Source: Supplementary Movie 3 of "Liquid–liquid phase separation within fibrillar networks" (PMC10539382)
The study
The authors use a cell-free synthetic analogue of condensates in the cell interior. Agarose gels, which are networks of fibrils, are soaked in ethanol, then in 4% v/v decane in ethanol, and finally in water on the microscope. As water replaces ethanol, decane becomes less soluble and is driven to separate from the mixture inside the gel.

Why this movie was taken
It is the full field of view from which a close-up movie of one region was cropped. The gel is 0.8% w/w agarose, with a mesh size of about 1.3 µm; no surfactant is mentioned for this movie. Three panels show the same field: left, red, a hydrophobic dye (BDP 558/568) that partitions into decane-rich liquid; middle, green, DTAF-labelled agarose network; right, transmitted-light bright-field. Confocal, 60× oil lens. Time runs from -30 to 560 s, about 2 s per frame; the clock is at the top right. What event marks zero is not stated. Scale bar 10 µm.

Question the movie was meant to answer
How do the oil and the surrounding agarose network change over time, across the whole field, during solvent exchange?

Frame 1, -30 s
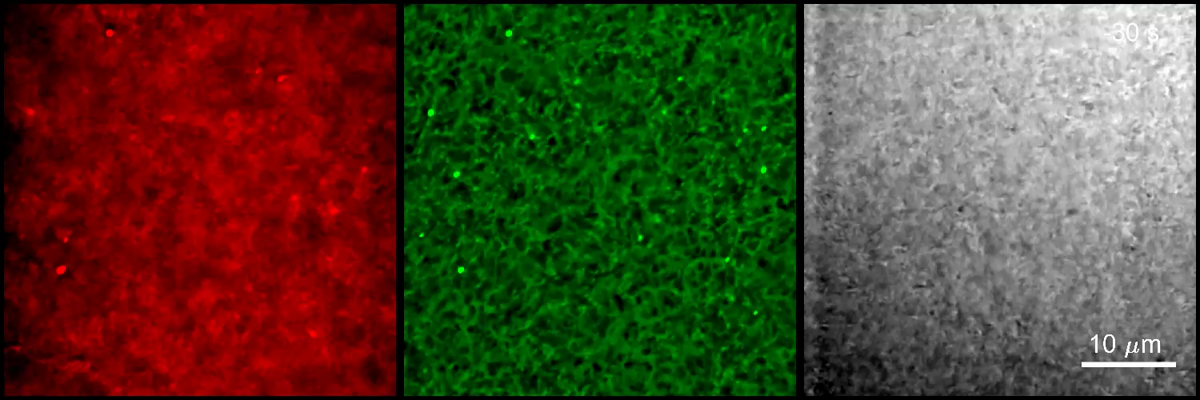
The gel is a stripped-down model of a cell interior, where condensates must form among cytoskeletal or chromatin fibres. Agarose fibrils, labelled with DTAF, form an elastic mesh whose pores hold a mixture of ethanol, decane and, increasingly, water. Ethanol keeps the decane dissolved; as water diffuses in and ethanol leaves, decane solubility falls until oil-rich liquid should separate. A growing droplet must then push fibrils aside, deform around them or wet them, so interfacial tension competes with network elasticity. The experiment asks which happens, and whether the mesh is altered.

At −30 s the liquid still appears to be a single phase, at least at this resolution. The BDP dye is spread through the gel as a diffuse mottle without sharp-edged droplets, and bright-field shows no population of round, refractile bodies. The agarose network is continuous, with fine strands and roughly micron-scale pores across the field and no large cavities. Its few bright specks are probably undissolved or aggregated agarose; several coincide with bright dye spots, so those spots may be dye adsorbed to the aggregates or signal crossover, rather than early oil. The dye's mottling could likewise reflect weak association with fibrils, though nanoscale oil droplets cannot be excluded.

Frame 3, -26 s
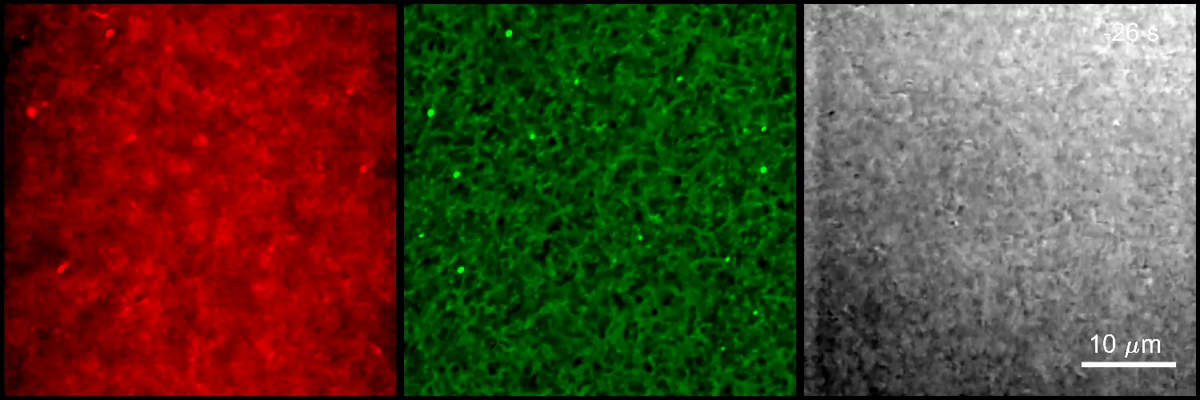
The liquid in the pores is moving while the agarose network stays put, so the dye's mottling is mostly not anchored to fibrils. The BDP pattern is almost wholly redrawn within about 2 s, and isolated bright spots appear and are gone a frame later, yet the agarose strands, pores and specks keep their positions. This weakens my earlier suggestion of fibril association. Dissolved dye should even out over micrometres in milliseconds, so the patches may be clouds of dye-rich oil droplets too small to resolve, drifting or diffusing through the open mesh. Ethanol–water mixing is an equally good reading of the shifting fine bright-field texture: in the study's dissolution movie a similar texture appears while decane is dissolving, so the texture alone does not report oil. "Single phase" was too firm, but sub-resolution oil is not shown either, and imaging noise could contribute.

Dye at some agarose specks changes shape or drops out between frames while the specks stay steady, so simple crossover cannot explain all of it; brief oil or dye contact is possible. No lasting large droplet or cavity has formed.

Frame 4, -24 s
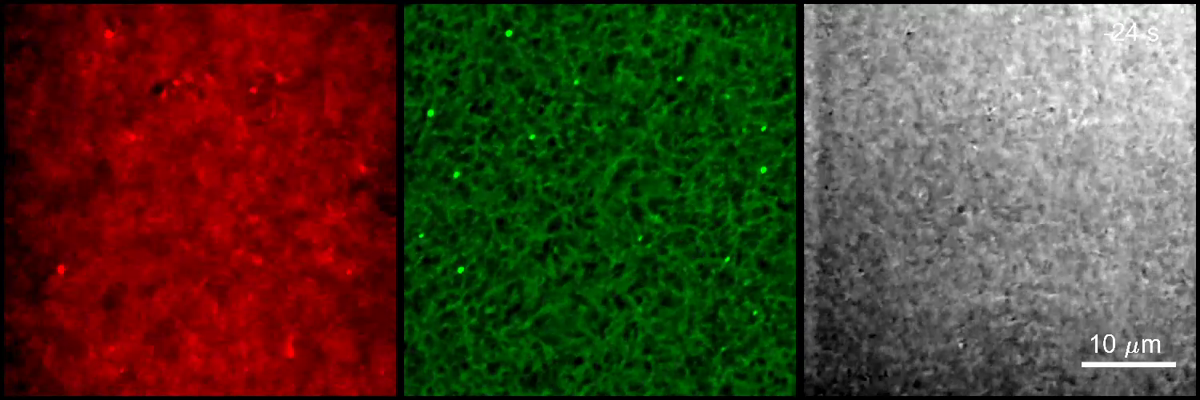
The agarose network still holds its shape while the pore liquid goes on rearranging, so phase separation, if under way, has not yet produced a lasting droplet large enough to push fibrils aside. Strands, pores and specks keep their places, yet the dye-rich and dye-poor patches have been redrawn within 2 s, as expected for clouds of tiny mobile oil droplets rather than oil fixed to fibrils.

A short row of dye-bright specks beside a dye-poor spot has appeared in the upper part of the gel, with no matching gap in the agarose. It is probably oil passing through the focal plane, perhaps blurred by movement during the scan; one frame cannot show whether it persists.

Contact with the agarose specks remains variable: dye at one changes from a streak to a compact spot, at another it fades, and several carry none. That favours intermittent oil capture over signal crossover, though stable wetting is not shown.

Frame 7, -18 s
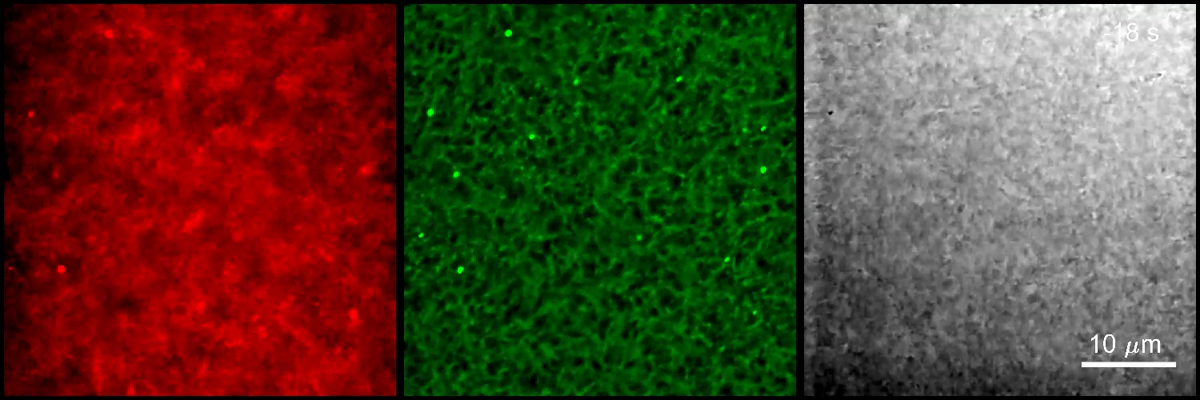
Phase separation still has not produced a coarse oil phase: the pore liquid keeps reshuffling within an agarose network that has not visibly deformed. The row of dye-bright specks was gone within 2 s, which supports oil in transit rather than a droplet settled in the mesh. Other free bright spots and streaks were equally brief, and the broader dye patches were redrawn each frame without growing or sharpening. If these are clouds of sub-resolution oil, there is no visible net coarsening yet. Bright-field looks somewhat finer-grained, but with such fluctuation that is weak evidence of changing droplet size.

The longer-lived dye spots sit at agarose specks. Three return at the same places, varying in brightness or shape, and a fourth, near the left edge, gains dye at −20 s and keeps it at −18 s. My "intermittent capture" therefore understated their recurrence. These aggregates may be sticky sites where dye or oil lingers and exchanges, although some crossover could contribute and other specks remain bare.

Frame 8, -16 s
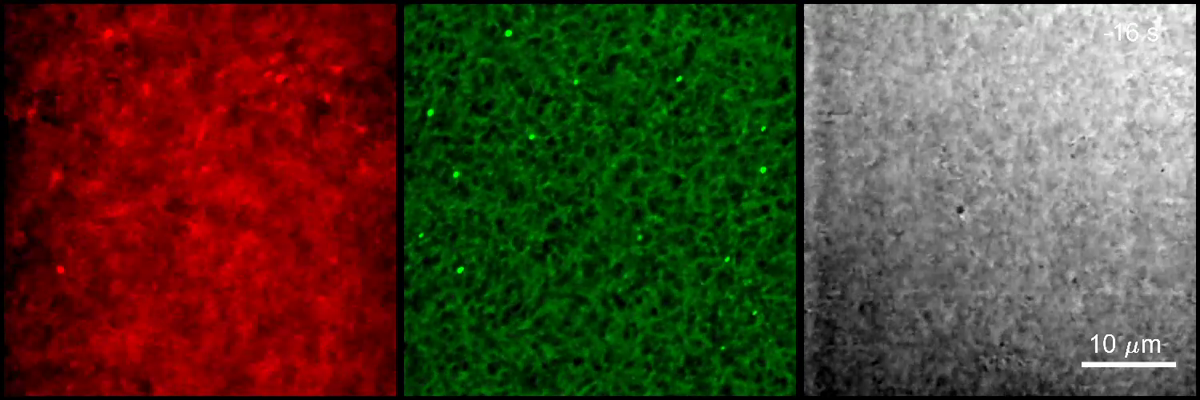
Phase separation may just have produced its first resolvable oil body, while the dye-bearing pore liquid stays on the move in an intact mesh. A compact, refractile body about 0.7 µm across is now in the middle of the bright-field view, where there was none 2 s before. The haze around it is unchanged, so it was not simply unveiled. The easiest reading is a droplet that has nucleated and outgrown the resolution limit, though one frame cannot exclude a particle arriving. It has no matching bright dye spot (the dye is, if anything, poor beside it) and no gap in the agarose, so it probably lies outside the confocal plane. Elsewhere the dye-rich and dye-poor patches have been redrawn, while agarose strands and specks hold their positions and no cavity opens.

Contact at the agarose specks continues to vary site by site. One lower-left speck keeps a compact dye spot and another above it gains a brighter, irregular patch, while the dye at the speck near the left edge is lost. A new scatter of dye-bright bodies surrounds an upper-right speck, perhaps oil caught briefly there, though similar clusters have vanished within a frame.

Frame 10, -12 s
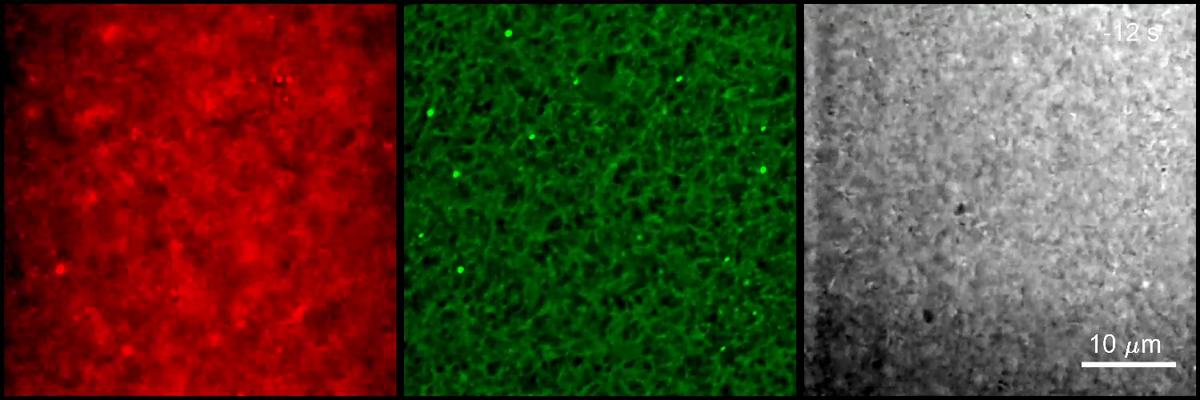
Oil is probably nucleating at several places now, although the agarose mesh as a whole still holds. The dark body in mid-field has not moved away over 4 s and has widened from about 0.7 to 0.9 µm, which growth explains better than debris. A second dark body has appeared below it, and a small bright one has come up at the lower right by −12 s. All three still lack a clear dye signal, so they may lie mostly outside the confocal plane.

Dye-bright spots return at the upper-right speck through −12 s, now as two side by side with a smaller one below, so my suggestion that this cluster might vanish within a frame was wrong. Their changing number and shape suggest exchange there rather than one stable film. The lower-left speck also keeps its dye spot, while the irregular patch at the speck above it is gone.

The agarose looks smoother and dimmer in a patch beside one upper speck, which could be the first local displacement of fibrils, or blurring by a droplet outside the focal plane. Bright-field texture is also coarser, but it needs to persist beyond the usual flicker.

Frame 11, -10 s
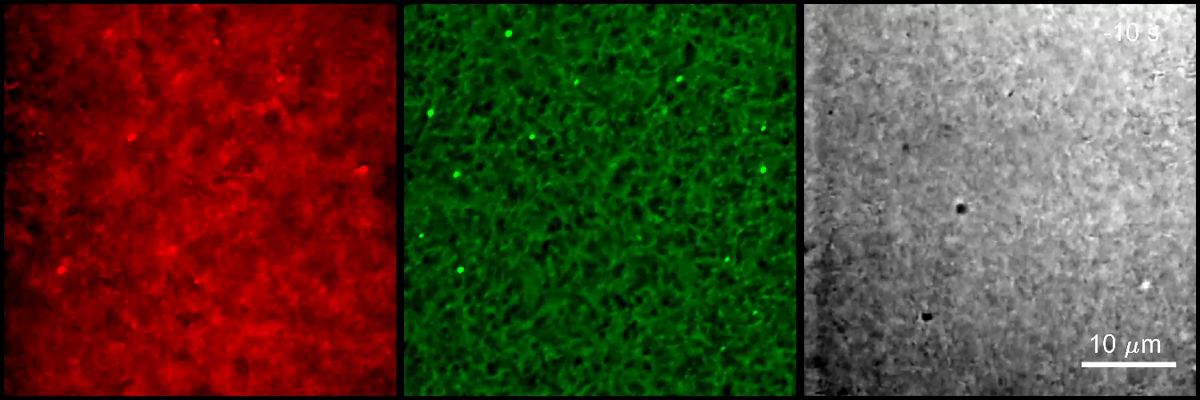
The refractile bodies go on gaining contrast at fixed sites, so they are more likely young oil than debris, while the mesh stays elastic and intact. The mid-field and lower dark bodies stay put and look sharper, and the bright body at the lower right has brightened and widened to about 0.9 µm. Debris would not be expected to appear at separate sites and strengthen together. Without matching dye, they probably sit mostly above or below the confocal plane.

Small amounts of oil or dye still gather at agarose aggregates and leave again. The upper-right cluster has gone from several bodies to one compact dye spot at the speck itself. Specks at the right edge and left of centre have gained bright dye, and the lower-left one keeps its spot. Since the specks themselves barely change, signal crossover alone is unlikely, and this looks more like repeated brief adsorption or wetting than steady droplet growth.

The smooth agarose patch no longer stands out and strands are visible there again, so it was probably defocus or a temporary disturbance, not a cavity starting to form. The coarser bright-field texture has also begun to revert to a finer grain, so it was flicker rather than lasting growth.

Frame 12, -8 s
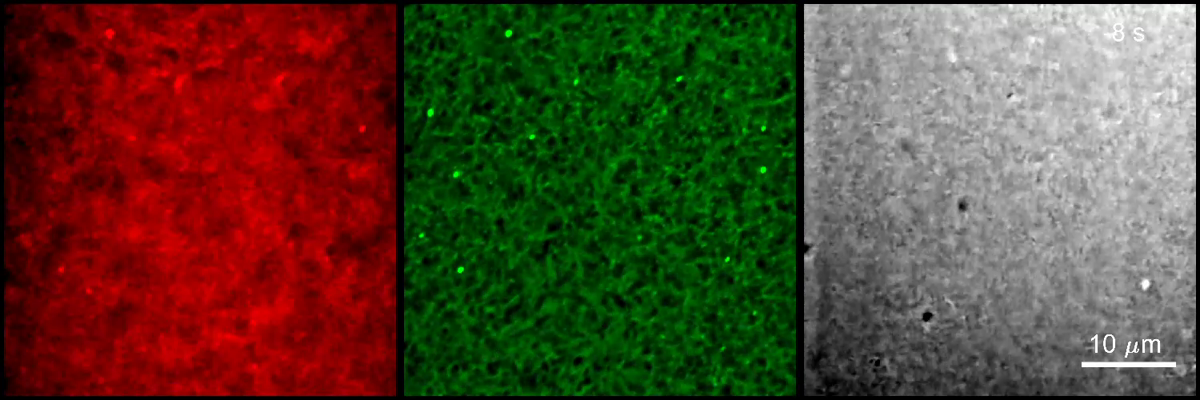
New oil bodies are probably still nucleating, while oil or dye keeps exchanging at fixed agarose aggregates and no cavity opens in the mesh. More refractile bodies become visible by −8 s: a bright one at the top, a small dark one below it, a hazy dark one left of the upper gel and one at the left edge. The lower-right and lower bodies hold their sites and contrast. The mid-field body looks blurred and its centre has moved by about 0.3 µm, which could be growth on one side or optical wobble through the haze; it does not drift away. None has clear dye yet.

Within 2 s the bright dye at the right edge has gone from one speck and a small spot sits on its neighbour above. The spots left of centre and at the lower left have dimmed, while the topmost speck gains dye. The upper-right spot has become a streak, and a similar one brightens beside the speck to its left. These specks are therefore probably weak, reversible capture sites, though I cannot tell whether oil passes directly between them.

Dye in the pore liquid is somewhat brighter across the middle of the gel, but within its usual fluctuation. The agarose strands keep their layout.

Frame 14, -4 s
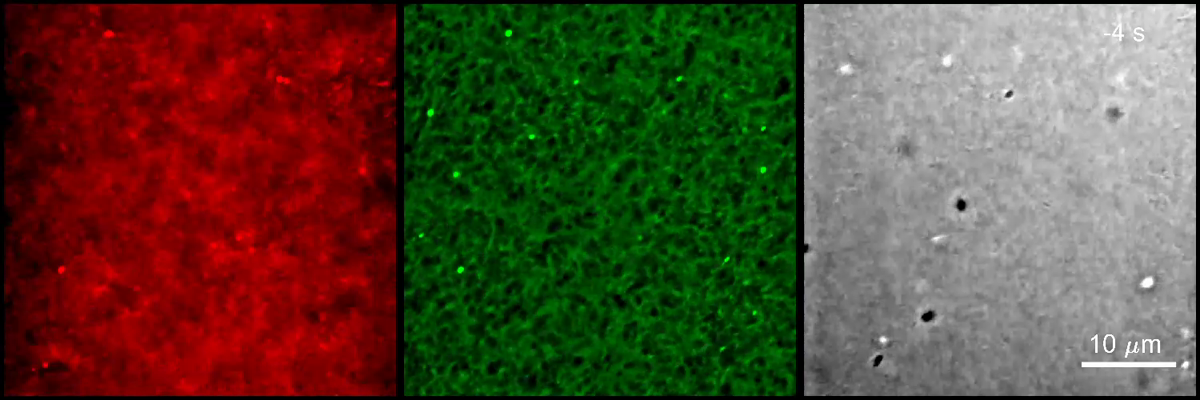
The pore liquid is becoming optically clearer, probably because the ethanol–water mixture above or below the focal plane is evening out, and the oil bodies are growing at the same time. Over 4 s the bright-field grain smooths and isolated, refractile bodies stand out. Clearing haze helps to unveil them, but the better-seen ones also widen: the mid-field body grows from about 0.9 to 1.1 µm across and the lower-right one from about 0.9 to 1.2 µm. Several, including the uppermost one, were already faintly visible in the same places. A few, such as the bright body near the left of the upper gel, seem new. Their oil could come from the supersaturated pore liquid or from smaller droplets dissolving. Most still lack matching dye or a gap in the agarose, so they probably lie largely outside the confocal plane.

The mid-field body keeps its shifted centre as it sharpens, which fits growth on one side.

Agarose pores look crisper but keep their layout. Dye patches still reshuffle, while the upper-right speck holds a compact spot that becomes two-lobed, consistent with continued oil exchange there.

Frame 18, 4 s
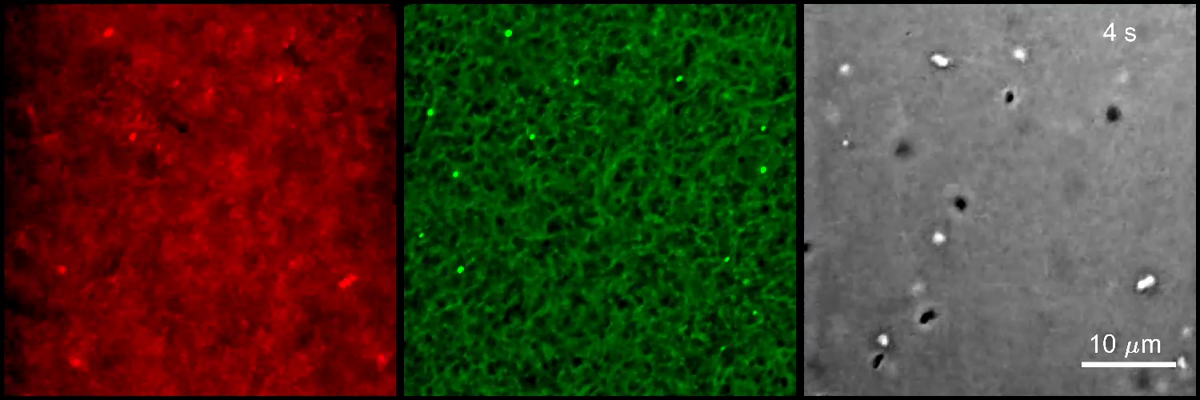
The oil bodies are starting to show dye in the confocal plane, as the fine refractive haze finishes clearing. By 0 s a dye-bright spot has formed on the refractile body at the lower right. It is still there at 4 s, now as a streak lying along the same axis as the body, which has lengthened. Dye also marks refractile bodies at the lower-left and lower-right corners at 4 s. The lower-right body was there before its dye, so oil is probably growing into the plane, or dye may be collecting on a pre-existing particle.

The uppermost body enlarges and lengthens, and its neighbour brightens and sharpens, which suggests growth or merging, though refocusing could do the same. At 4 s the diffuse dye drops about 15% below its earlier average and just under its earlier range, as if small or dissolved oil were being consumed; one frame needs confirmation. The agarose shows no cavities, so any droplets probably fit the pores or bend fibrils below resolution.

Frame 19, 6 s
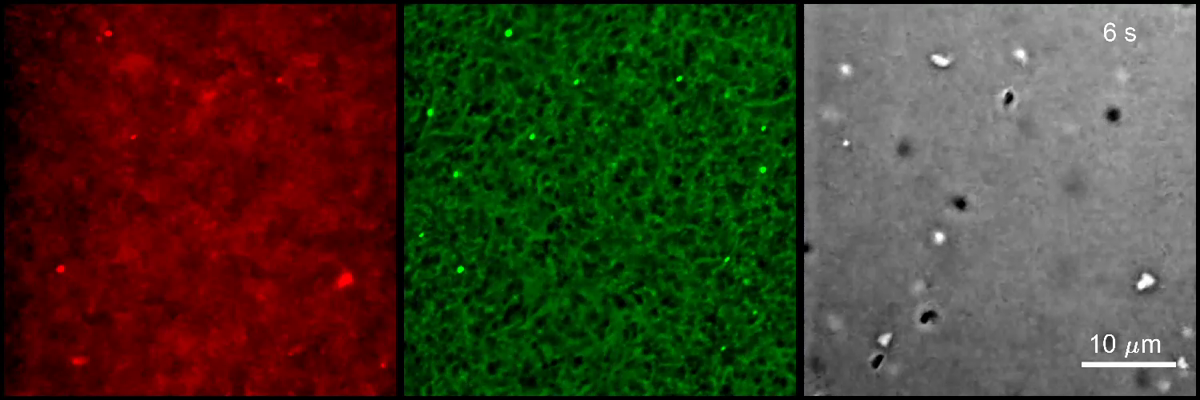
The lower-right body is now the strongest candidate for a lasting oil droplet, because dye and refraction change shape together there. Its dye signal goes from a thin streak to a shorter, broader and brighter patch, and the bright-field body turns from two lobes into a blunt, irregular shape. That fits small droplets merging, or oil gathering, at one site, though a body shifting through focus could look similar. A free droplet should round up quickly, so the irregular outline suggests that fibrils confine it or that several droplets still sit side by side. The agarose shows no matching gap; instead a DTAF-bright speck, not distinct at −30 s, sits exactly at this body, so oil may have started on an aggregate.

Other sites are less settled. Dye persists at the lower-left corner, but the lower-right corner spot shrinks to a trace, weakening my case for that one. The uppermost body bends into a crescent without clear dye, so its growth remains unproven. The diffuse dye falls further, to nearly 30% below its average before 4 s. That is well outside its earlier flicker, as expected if dye is leaving the surrounding liquid for oil.

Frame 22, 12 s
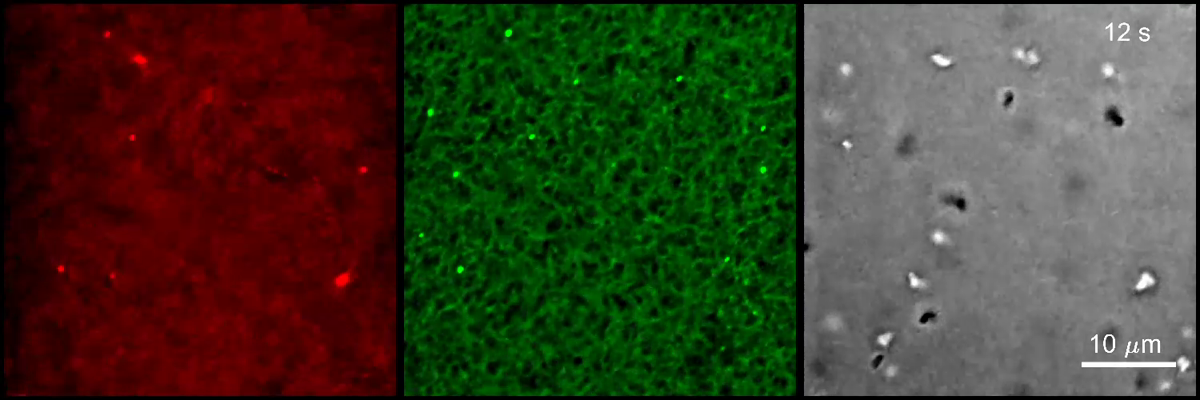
Oil now appears to be collecting at more sites, as small droplets join or swell in place inside a mesh that still holds. The uppermost refractile body, which I had left unproven for lack of dye, gains a bright BDP spot by 10 s and keeps it at 12 s, so it probably does hold oil. Another body left of the lower gel emerges from a faint blur over 6 s into a sharp, irregular shape, and dye marks it at 12 s; it may be growing or moving into focus. The lower-right body keeps its dye while the patch changes outline, so it has not relaxed to a sphere.

Several other bodies, including the mid-field one, gain a lobe or neighbour without moving, as expected for oil spreading between adjoining pores, though these still lack clear dye. Dye at the lower-left corner is gone, weakening that candidate.

The diffuse dye holds near 90 on the 8-bit display at 6–10 s and drops to 76 at 12 s, against about 126 before 4 s. The fall is now sustained over five frames, so the surrounding liquid is probably being depleted as dye and decane enter the oil. The agarose opens no clear cavity.

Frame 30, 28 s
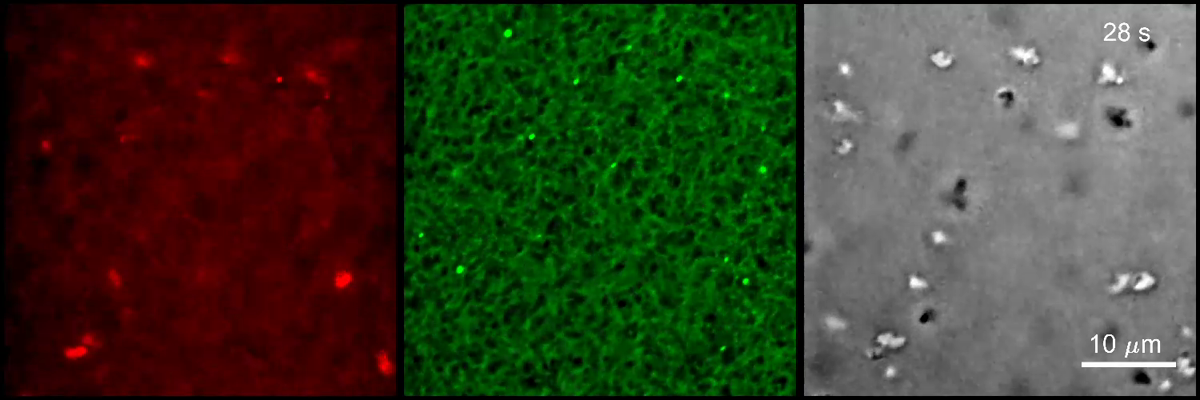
Phase separation is now leaving lasting oil at several sites, probably by repeated local nucleation and merging of droplets held by the mesh. From about 20 s, BDP stays and strengthens on the irregular body left of the lower gel and at the lower-right corner, so I discounted that corner too soon. By 26–28 s, dye also marks the enlarged lower-left cluster, where a dark body and its bright neighbour have become one ragged structure. Hazier dye coincides with the refractile bodies along the top.

Growth is stepwise: a new body appears near the left edge by 18 s, and another beside the lower-right droplet by 26 s. That neighbour has no clear dye, so it may lie out of plane. Diffuse dye rebounds at 22 s, then falls to about half its starting level at 24–28 s, consistent with oil depletion but not proving it.

The agarose opens no clear cavity. Two left-hand specks vanish, perhaps through local displacement or a shift in focal depth. The speck at the lower-right droplet, already present, becomes the brightest in its surroundings; other dye-bright bodies show no such signal, so crossover is unlikely, and the same depth shift or gathered agarose could explain it.

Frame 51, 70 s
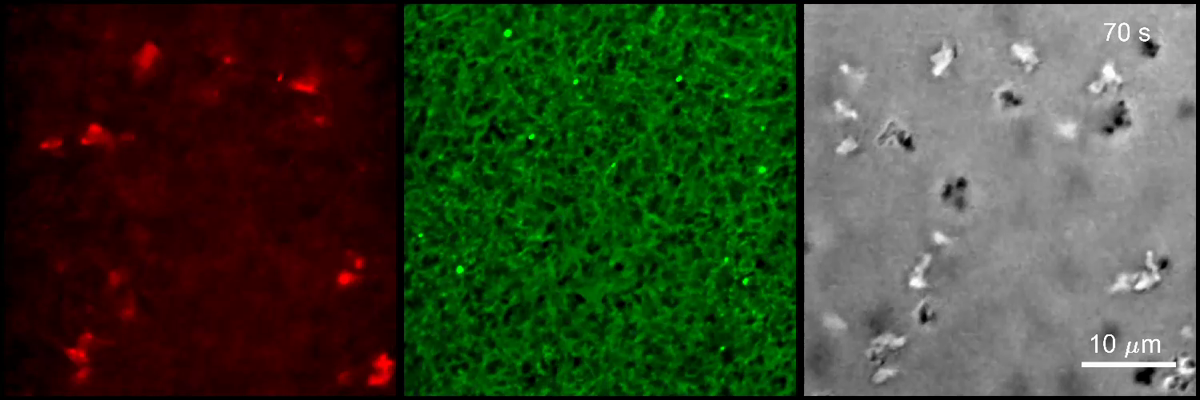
The oil is now growing as ragged, branching bodies that probably thread from pore to pore while the agarose holds them in place. One body left of the upper gel was only a blur nearby at 28 s. It appears sharply with dye by 42 s, then extends into an arch by 70 s. The lower-right body adds a lobe and a second dye spot late in the interval, and the lower-right corner and lower-left oil also spread.

The lobes are roughly pore-sized and do not round up, so fibrils probably block relaxation. The agarose mostly keeps its layout and its average under oil is hardly lower than elsewhere, which favours oil permeating between fibrils. There is an early exception: under the lower-left oil one pore-sized dark spot has opened, where DTAF stays near 40% of the field median from about 30 s, so a little local displacement may already occur. The mid-field body has gained several lobes in place; still without dye, it is probably oil outside the confocal plane.

Diffuse dye falls across the gel as dye-rich oil expands, strengthening the case for depletion of the surrounding liquid, although bleaching could contribute.

